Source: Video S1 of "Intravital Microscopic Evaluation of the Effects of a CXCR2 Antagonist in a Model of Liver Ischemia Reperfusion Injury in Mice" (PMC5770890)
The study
The authors clamp the blood supply to part of the mouse liver for 60 min, release it, and use confocal intravital microscopy to follow neutrophils at different reperfusion times, with or without reparixin, a CXCR1/2 antagonist.

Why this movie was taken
It is the sham control, a mouse given the same operation without vascular occlusion, for comparison with livers at 6, 12 and 24 h of reperfusion. The anaesthetised male LysM-eGFP mouse has its liver exposed and imaged with a 10x objective. Green is eGFP, mainly in neutrophils; settings were chosen to favour GFP-bright cells. Red/orange is Sytox Orange, injected intravenously to stain DNA as an indicator of cell death. Single panel, one frame per min for 30 min. The legend gives a 100 µm scale bar, but none is visible in the first and last frames.

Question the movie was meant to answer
How many neutrophils are in the liver without ischemia, how do they behave, and is there Sytox-labelled DNA?

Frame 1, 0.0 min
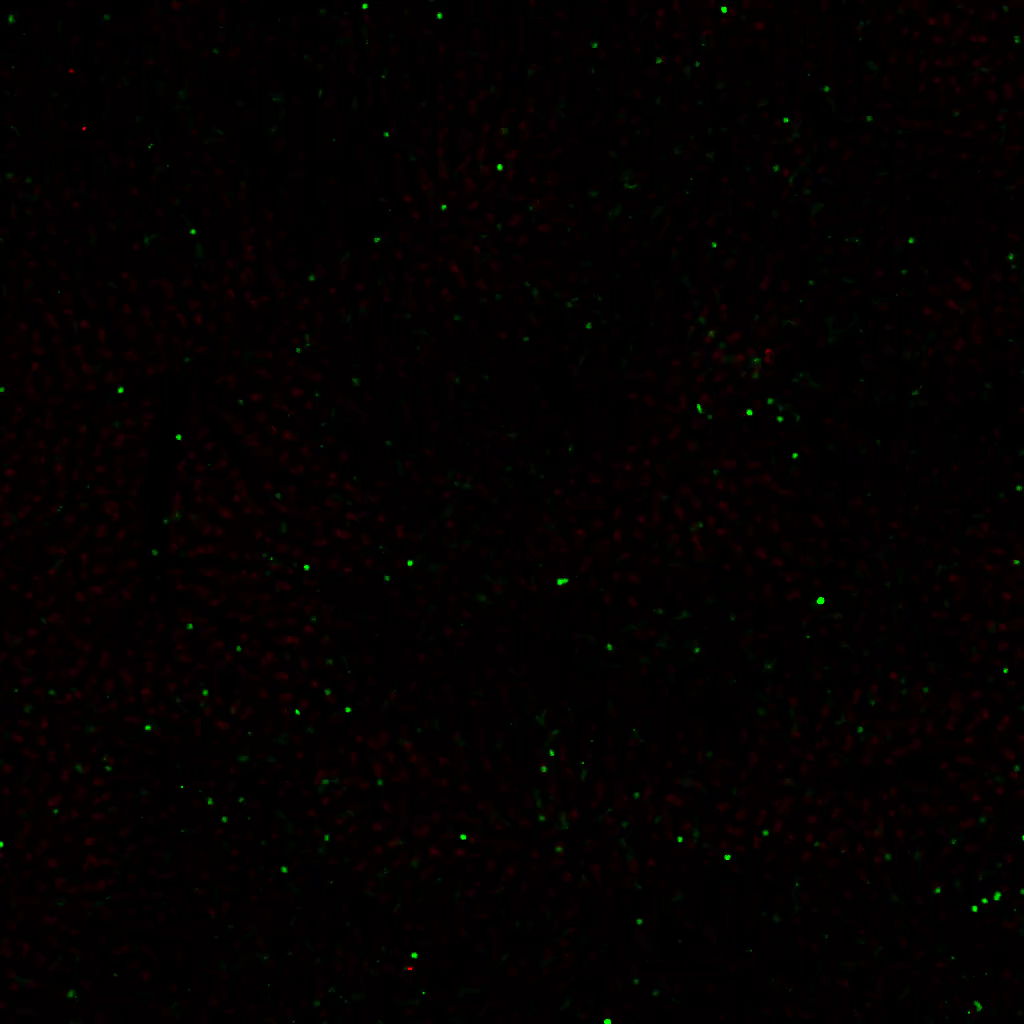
The liver is filmed through its surface, where blood from portal venules and hepatic arterioles filters through sinusoids between plates of hepatocytes and drains into central veins. Neutrophils normally pass through or pause briefly in these narrow channels. In other work on ischemia-reperfusion, damaged cells release signals and CXCR2-binding chemokines that make neutrophils accumulate, crawl and add to the injury. This sham liver never lost its flow, so it tests how much recruitment and death surgery and exposure cause by themselves.

At the start the tissue looks quiet. GFP-bright cells, most likely neutrophils, are sparse (about 50), compact and mostly single across several lobules, with only a few small loose groups. Dimmer, less regular GFP cells are probably monocytes or macrophages, which also use the LysM promoter, or neutrophils out of focus. Intense Sytox signal is limited to four tiny spots, one beside a neutrophil, so exposed DNA is rare. The faint Sytox-channel dots run in rows that follow the hepatocyte plates and are weaker in some regions. Each is about as wide as a neutrophil and they lie roughly two such widths apart, about one per hepatocyte, so they could be nuclei holding a little dye, or autofluorescence. They are too weak and regular to read as widespread death. One frame cannot show whether the neutrophils are arrested, crawling or passing through.

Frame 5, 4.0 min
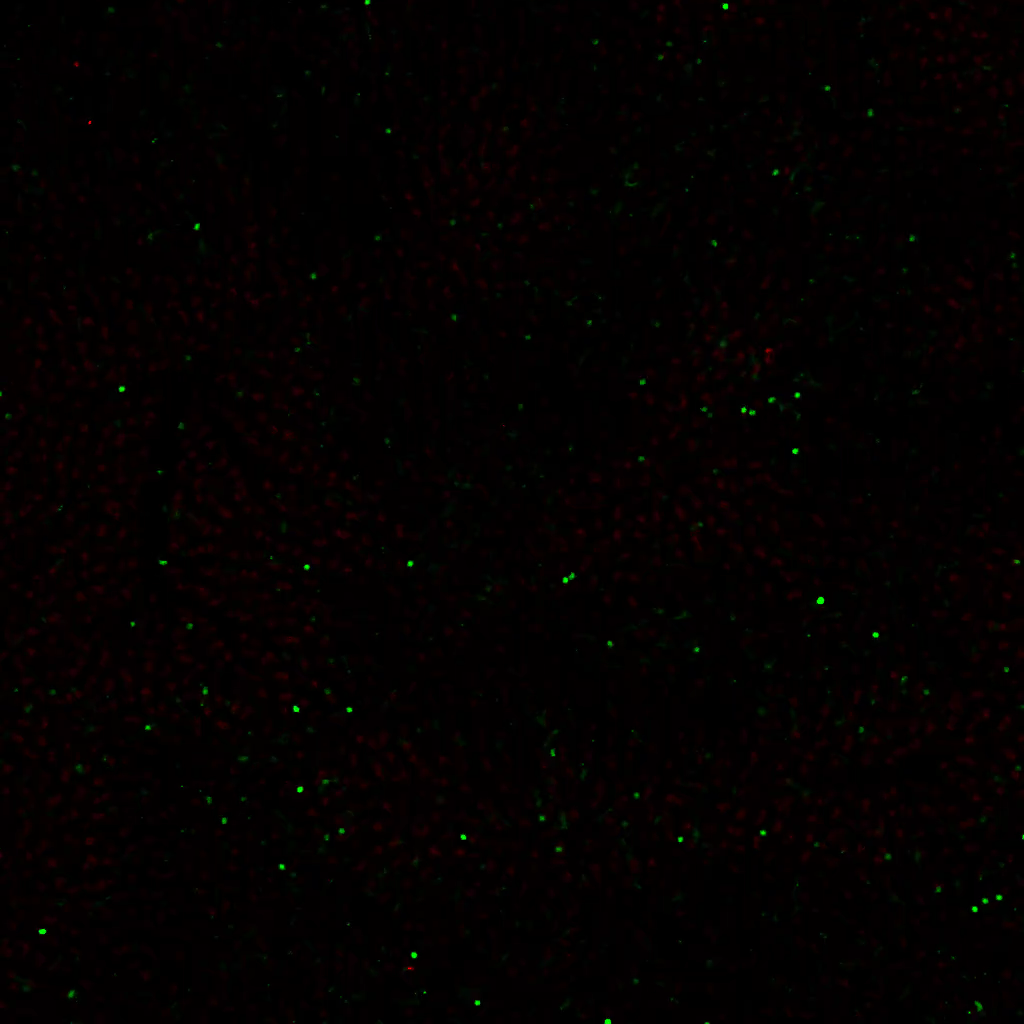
Two kinds of neutrophil behaviour now separate. Some cells are held in place: the closely spaced trio, the cell beside a Sytox spot and several singles keep their positions from minute to minute, so they are probably arrested in sinusoids by adhesion or by the tight fit. Others appear in one frame and are gone a minute later, while new ones show up elsewhere. These are probably cells passing through with brief pauses, although at one frame per minute their paths cannot be followed and some may simply have left the focal plane.

Contacts also seem temporary. One neutrophil sits against a neighbour for about two frames, then only one of the pair remains, and a touching pair near the centre loosens. The loose group near the faint Sytox patch rearranges without clearly growing. Neutrophils are thus turning over rather than building a cluster, and the intense Sytox spots have not multiplied, giving no sign of spreading death.

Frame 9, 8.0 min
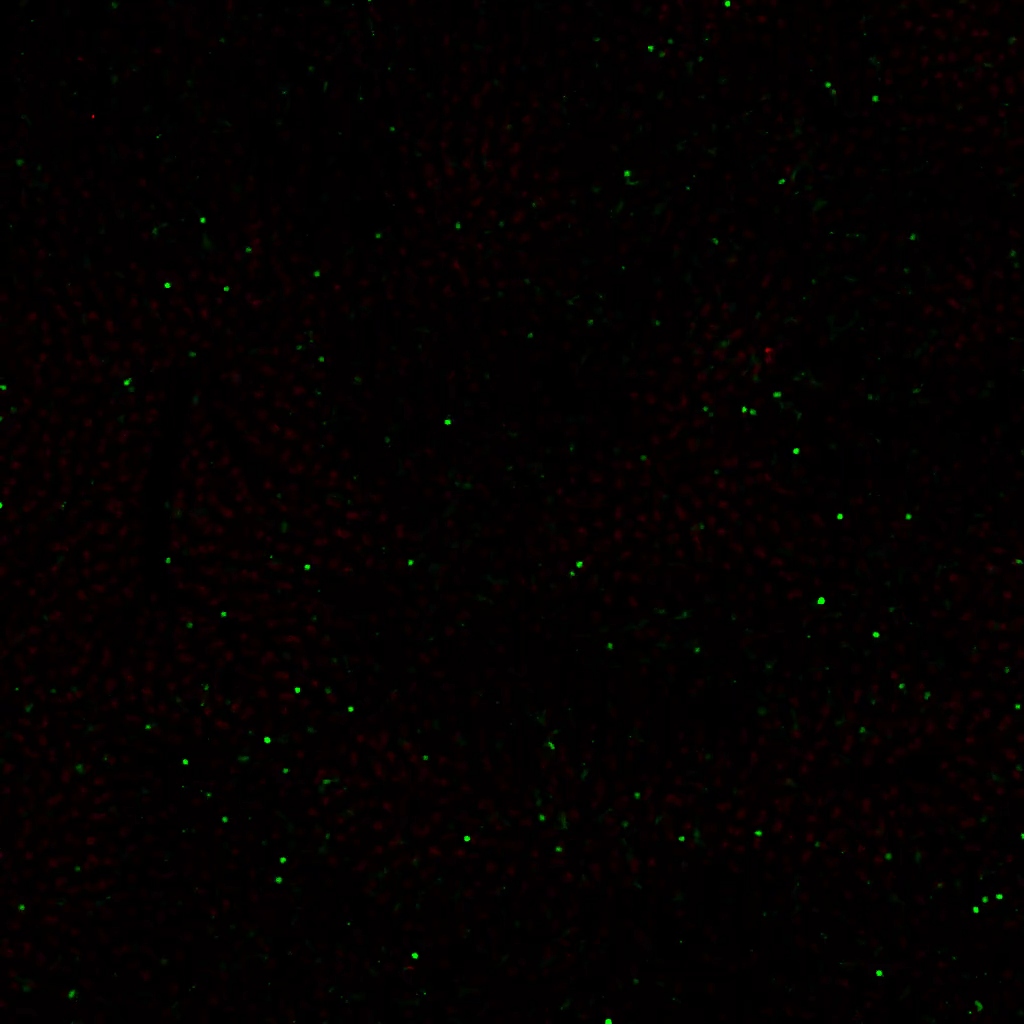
A third neutrophil behaviour appears between arrest and passage: slow crawling. In the left parenchyma, one neutrophil advances most between 4 and 5 min, then slows almost to a stop by 8 min, while neighbouring cells barely move. The central pair creeps in the same general direction and separates by 7 min. This shift exceeds the slight local tissue movement, so these cells are probably crawling along sinusoidal walls through integrin or CD44 adhesion, although a slow push by blood flow is possible.

Turnover continues, with a burst of arrivals at 7 min. Newcomers lodge for several minutes in previously unoccupied places, while a second cell beside one of them and a fourth beside the trio are each seen only at 7 min. Bright cells go from about 50 at 4 min to about 65 at 7 min and about 60 at 8 min, so arrivals only briefly outpace departures. The loose group near the faint Sytox patch loses a member, arguing against chemokine-driven swarming there. The patch brightens slightly while the small Sytox spots fade and none is added, so there is still no sign of spreading death.

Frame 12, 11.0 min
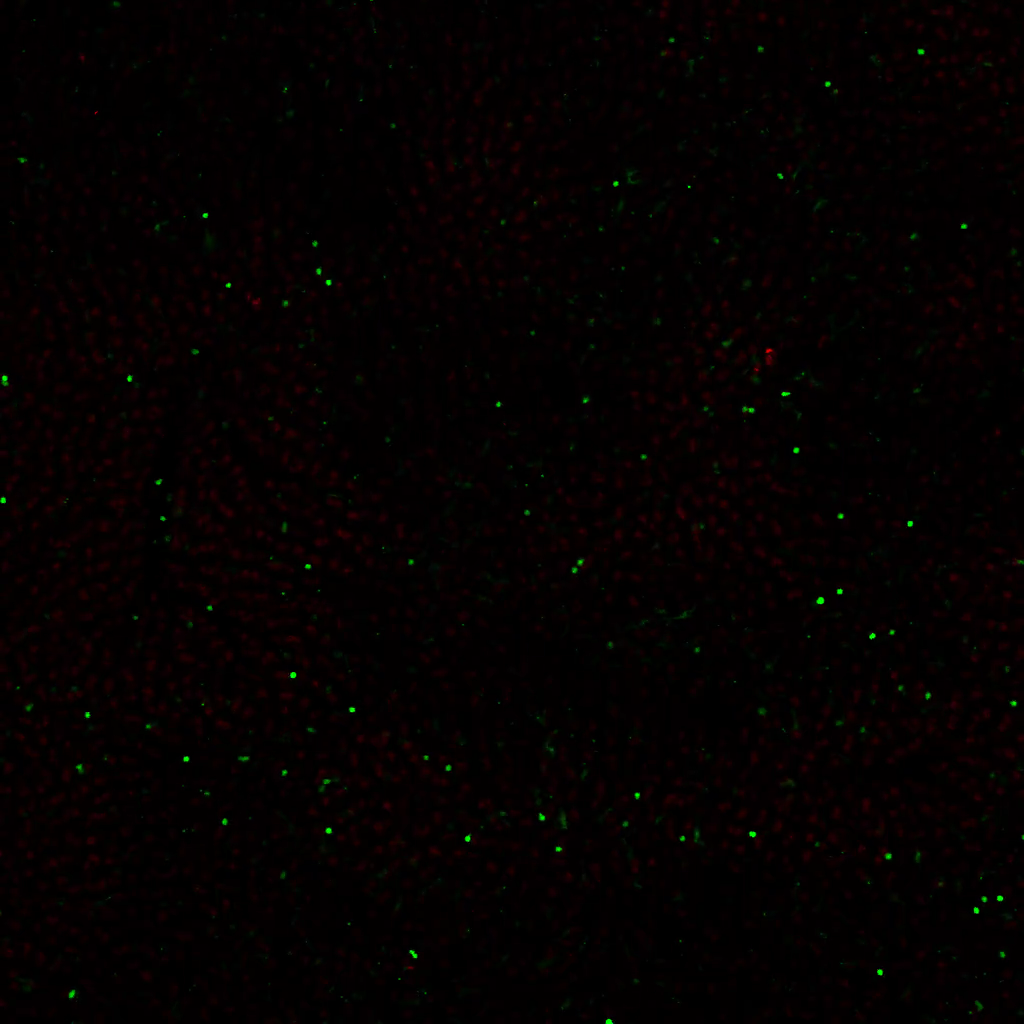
Neutrophils keep exchanging, and some gather along what is probably a small vein: an elongated gap in the parenchyma on the left. One GFP cell has held at its edge since at least 4 min and lets go or dims by 11 min. By 10 min several cells lie there, and a new one on the opposite edge holds its place to 11 min while those further along change position. This fits adhesion on the endothelium, with some rolling or release, although the lower cells cannot be matched between frames with certainty.

Arrest also proves reversible. Above this vessel, one neutrophil creeps about a cell width from 8 to 10 min, then is gone at 11 min. Nearby, two newcomers join a resident cell, forming a threesome too recent to call a cluster. Below, another crawls until 10 min and then stops, while its neighbours hold still. The original trio remains lodged.

A weak Sytox spot becomes distinct in the left parenchyma at 9 min and persists. The older patch strengthens, with a second small focus beside it from 10 min. The row-ordered background also brightens across the field, so dye loading or focus may contribute, although the patches gain more. The neutrophil nearest the older patch stretches and creeps about a cell width past it without closing in, and none converges on either, so any damage remains isolated.

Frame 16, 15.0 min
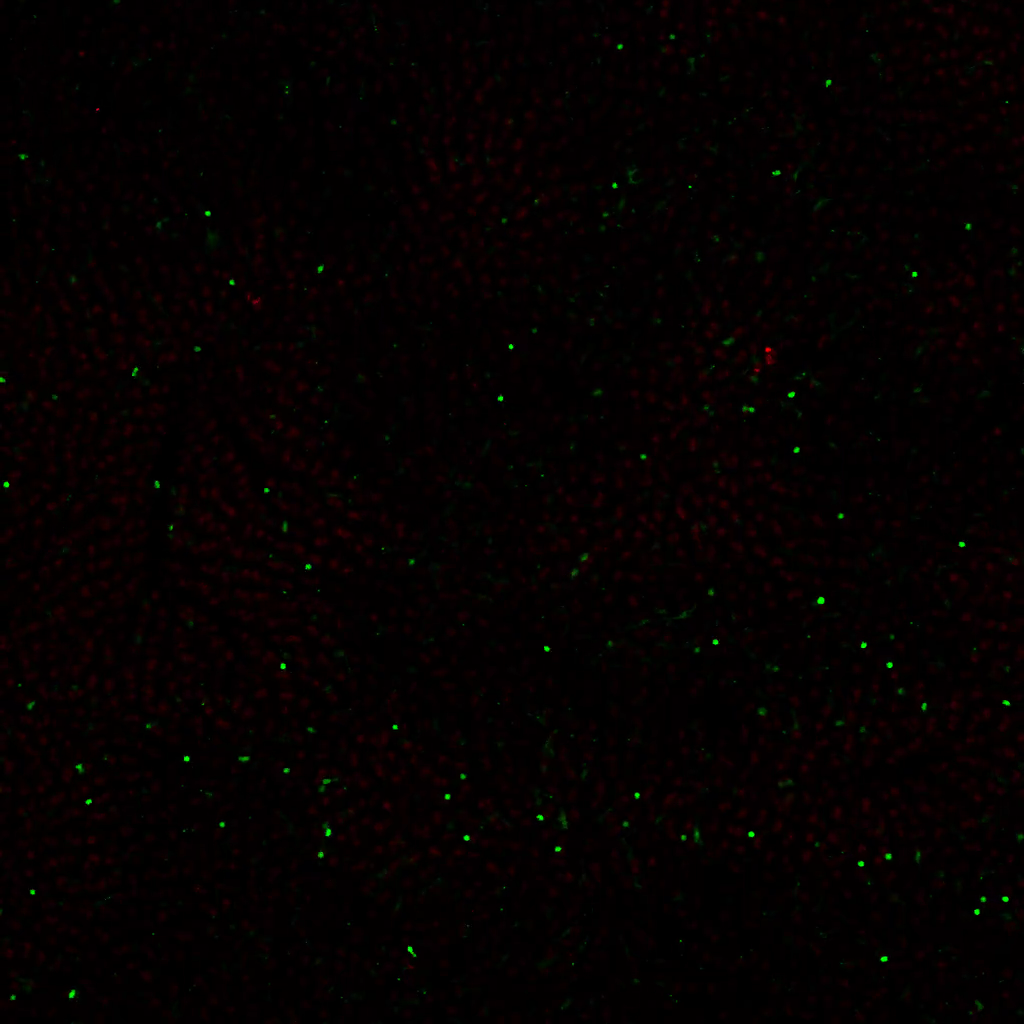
Neutrophil traffic continues without build-up. The recent threesome beyond the vein falls to one cell by 12 min and stays that way, confirming that it was a chance grouping. Near the Sytox patch, a newcomer appears only at 13 min. The adjacent elongated neutrophil becomes more compact and creeps on by about a cell width, slightly away from the patch, so the patch still draws no swarm even though it and its small neighbouring focus brighten until about 13 to 14 min. Elsewhere, a short file of cells, probably in one sinusoid, is seen only at 14 min, which suggests rapid passage.

Other cells move in stops and starts. One in the lower-left parenchyma sits still until 13 min, then creeps nearly two cell widths by 15 min. On the right, another shifts from 11 to 12 min and then nearly stops, while a newcomer beside it creeps the same way from 14 min. This fits adhesion being made and released, or cells briefly stuck by their size and then freed by flow. Along the vein, one cell stays attached while those beyond it change. Overall numbers look similar, with no strong new Sytox focus.

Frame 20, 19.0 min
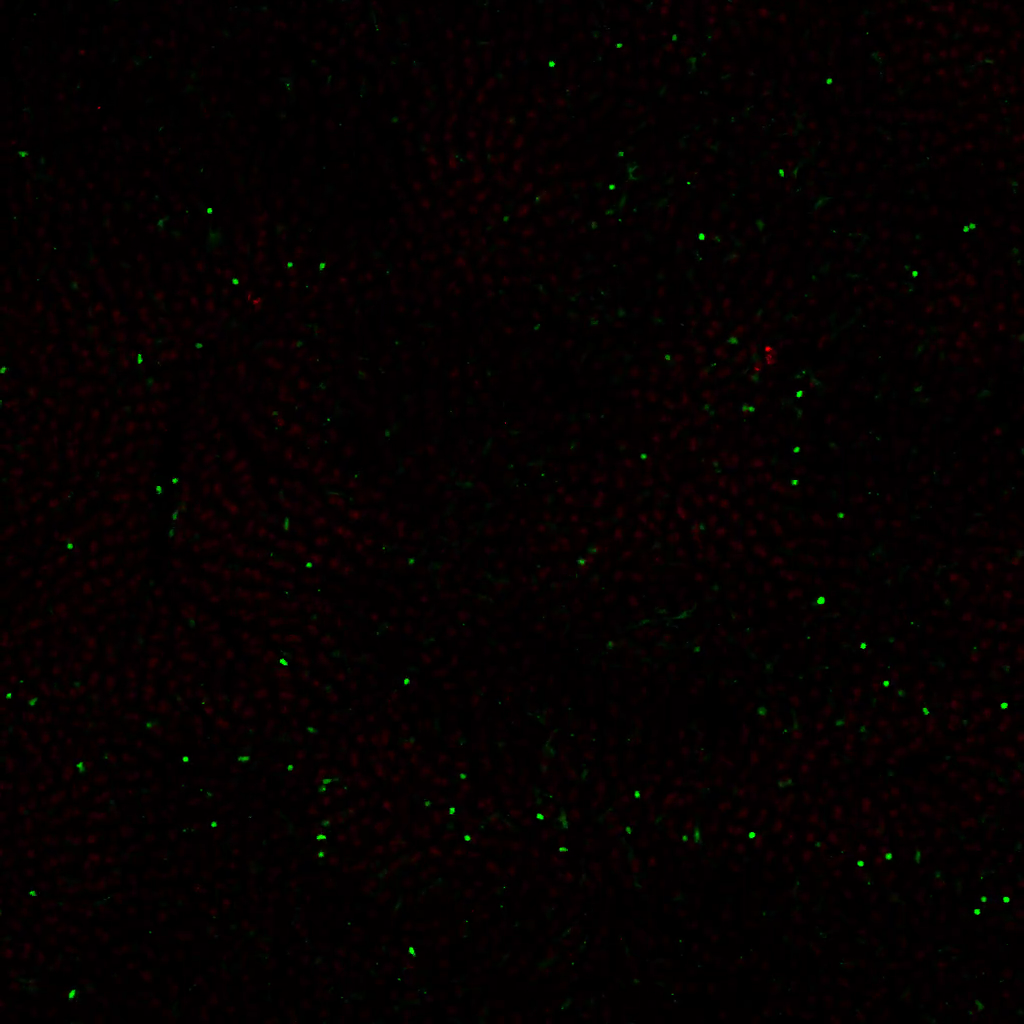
Neutrophils keep changing places, and long-held cells can let go. Toward the upper centre, a cell held since about 10 min slides more than a cell width at 16 min and is gone by 17 min; its companion, new at 15 min, has already left by 16 min. The original central pair, lower down, stays in place but dims and draws apart. A newcomer lodges nearby at 16 and 17 min, then is gone. A cell in the lower-right parenchyma barely shifts until 18 min, then moves about two cell widths in a minute. It probably lost its grip or was freed by flow.

Beside the bright Sytox patch, one neutrophil creeps about a cell width in four minutes, slightly away from the patch, while the dim pair nearby stays put. Together with the unchanged patch, this further weakens any idea of chemotaxis toward dying cells.

Other cells arrive and stay for now: one left of the vein from 16 min, and one near the weak left Sytox spot from 17 min. By 18 min GFP cells sit on both edges of the vein; the one on the left edge has held since 10 min, so adhesion to its wall can last. Several others appear only at 19 min. The original trio remains, and overall numbers look similar.

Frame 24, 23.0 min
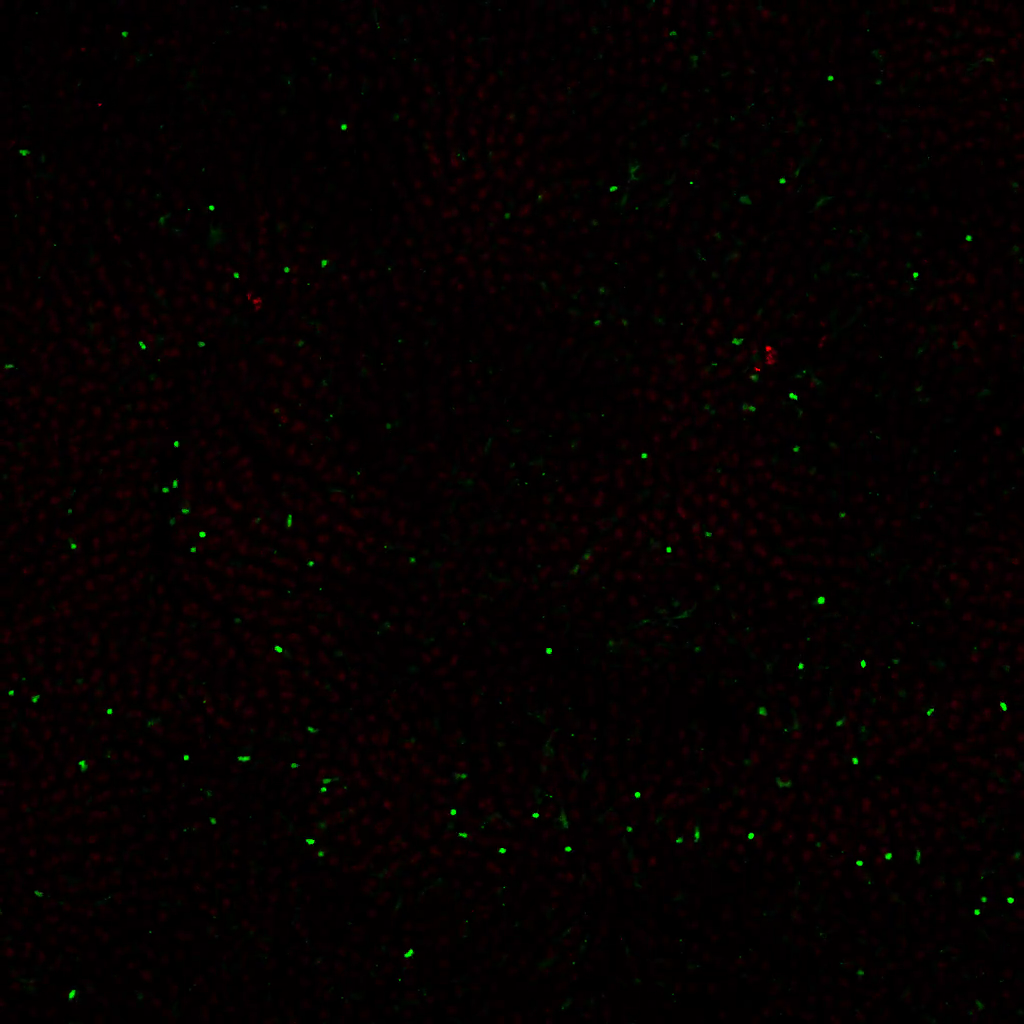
Neutrophils are crawling more clearly now, and still not gathering in the parenchyma. In the lower-left parenchyma one newcomer lodges at 20 min, creeps about two cell widths toward a small resident group by 21 min, slows, and is gone at 23 min without joining. Nearby, another speeds up before disappearing at 22 min, while a neighbour crawls steadily and slowly. On the right, what is probably one cell covers several cell widths from 20 to 23 min. These differing speeds and directions suggest local crawling and release rather than a shared chemokine gradient.

Along the vein, GFP cells increase from about four to seven. Three appear only at 23 min, but the bright older ones have held for 6 to 13 min, so some of this adhesion is stable rather than brief.

Both Sytox patches look slightly brighter and a weak new spot becomes distinct near the larger one at 21 min, though the row-ordered background is also still brightening, so dye loading or focus may contribute. The neutrophil beside the larger patch stops moving away at about 20 min and turns back. A fourth cell again visits the trio briefly and leaves; bright cells edge up from about 65 to 70.

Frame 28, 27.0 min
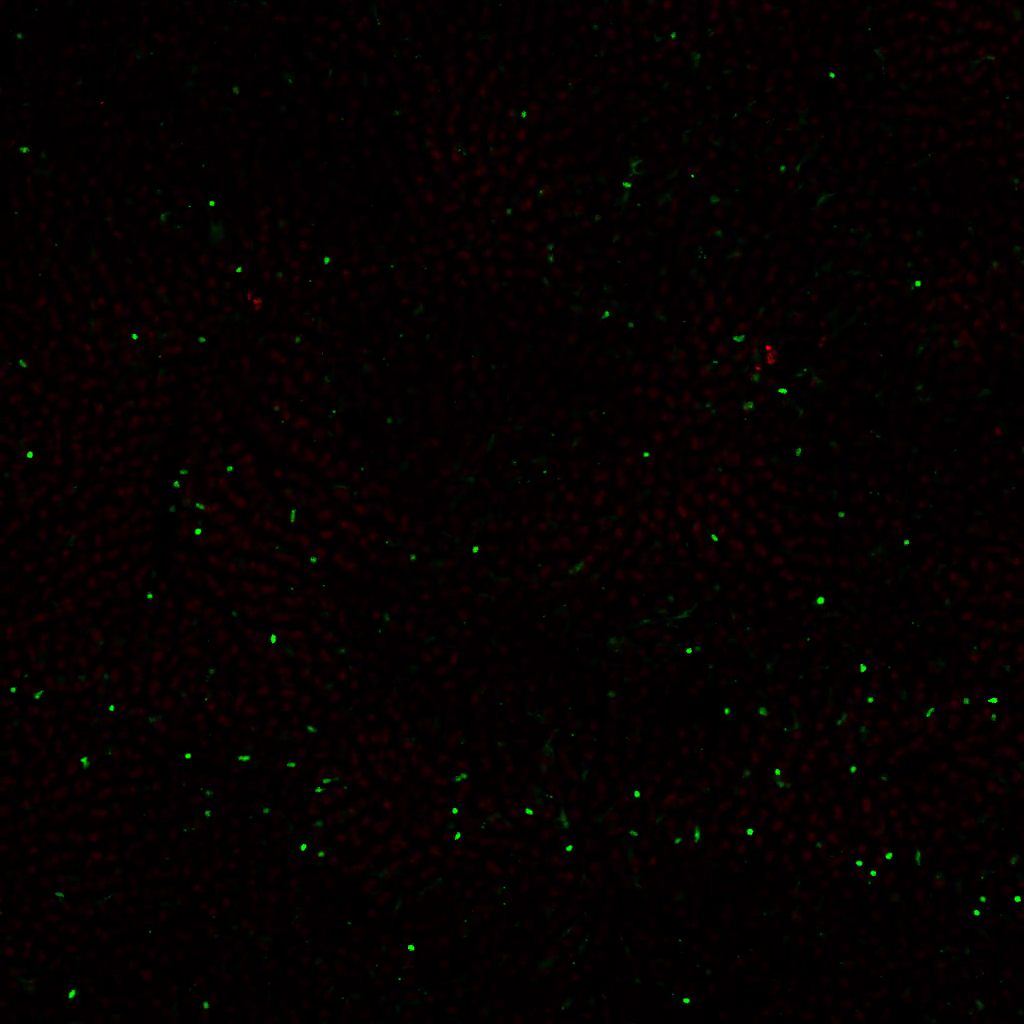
Neutrophil exchange continues, and some of the extra cells at the vein prove temporary: two of the three most recent arrivals are gone by 24 min. The third stays to 27 min beside the older cells, leaving about five, more than the two or three seen at the start. Brief and lasting endothelial adhesion are thus mixed, and a slow local gain is possible.

In the lower-right parenchyma, several newcomers lodge. One stays put from 24 min, another creeps and stops by 26 min. A third appears at 25 min, barely moves, then travels about two cell widths by 27 min to lie beside a dim, irregular GFP cell, probably a macrophage. This may be contact or just a shared sinusoid. Bright cells number about 70 until 26 min and nearly 80 at 27 min.

The neutrophil beside the larger Sytox patch moves nearly two cell widths back along its earlier path, mostly after 25 min, and ends more than a cell width closer to the patch. That leaves some attraction possible, but it does not reach the patch and no others converge. Near the smaller patch, one neutrophil fades or leaves by 27 min. Neither patch spreads, so strong Sytox signal remains isolated.

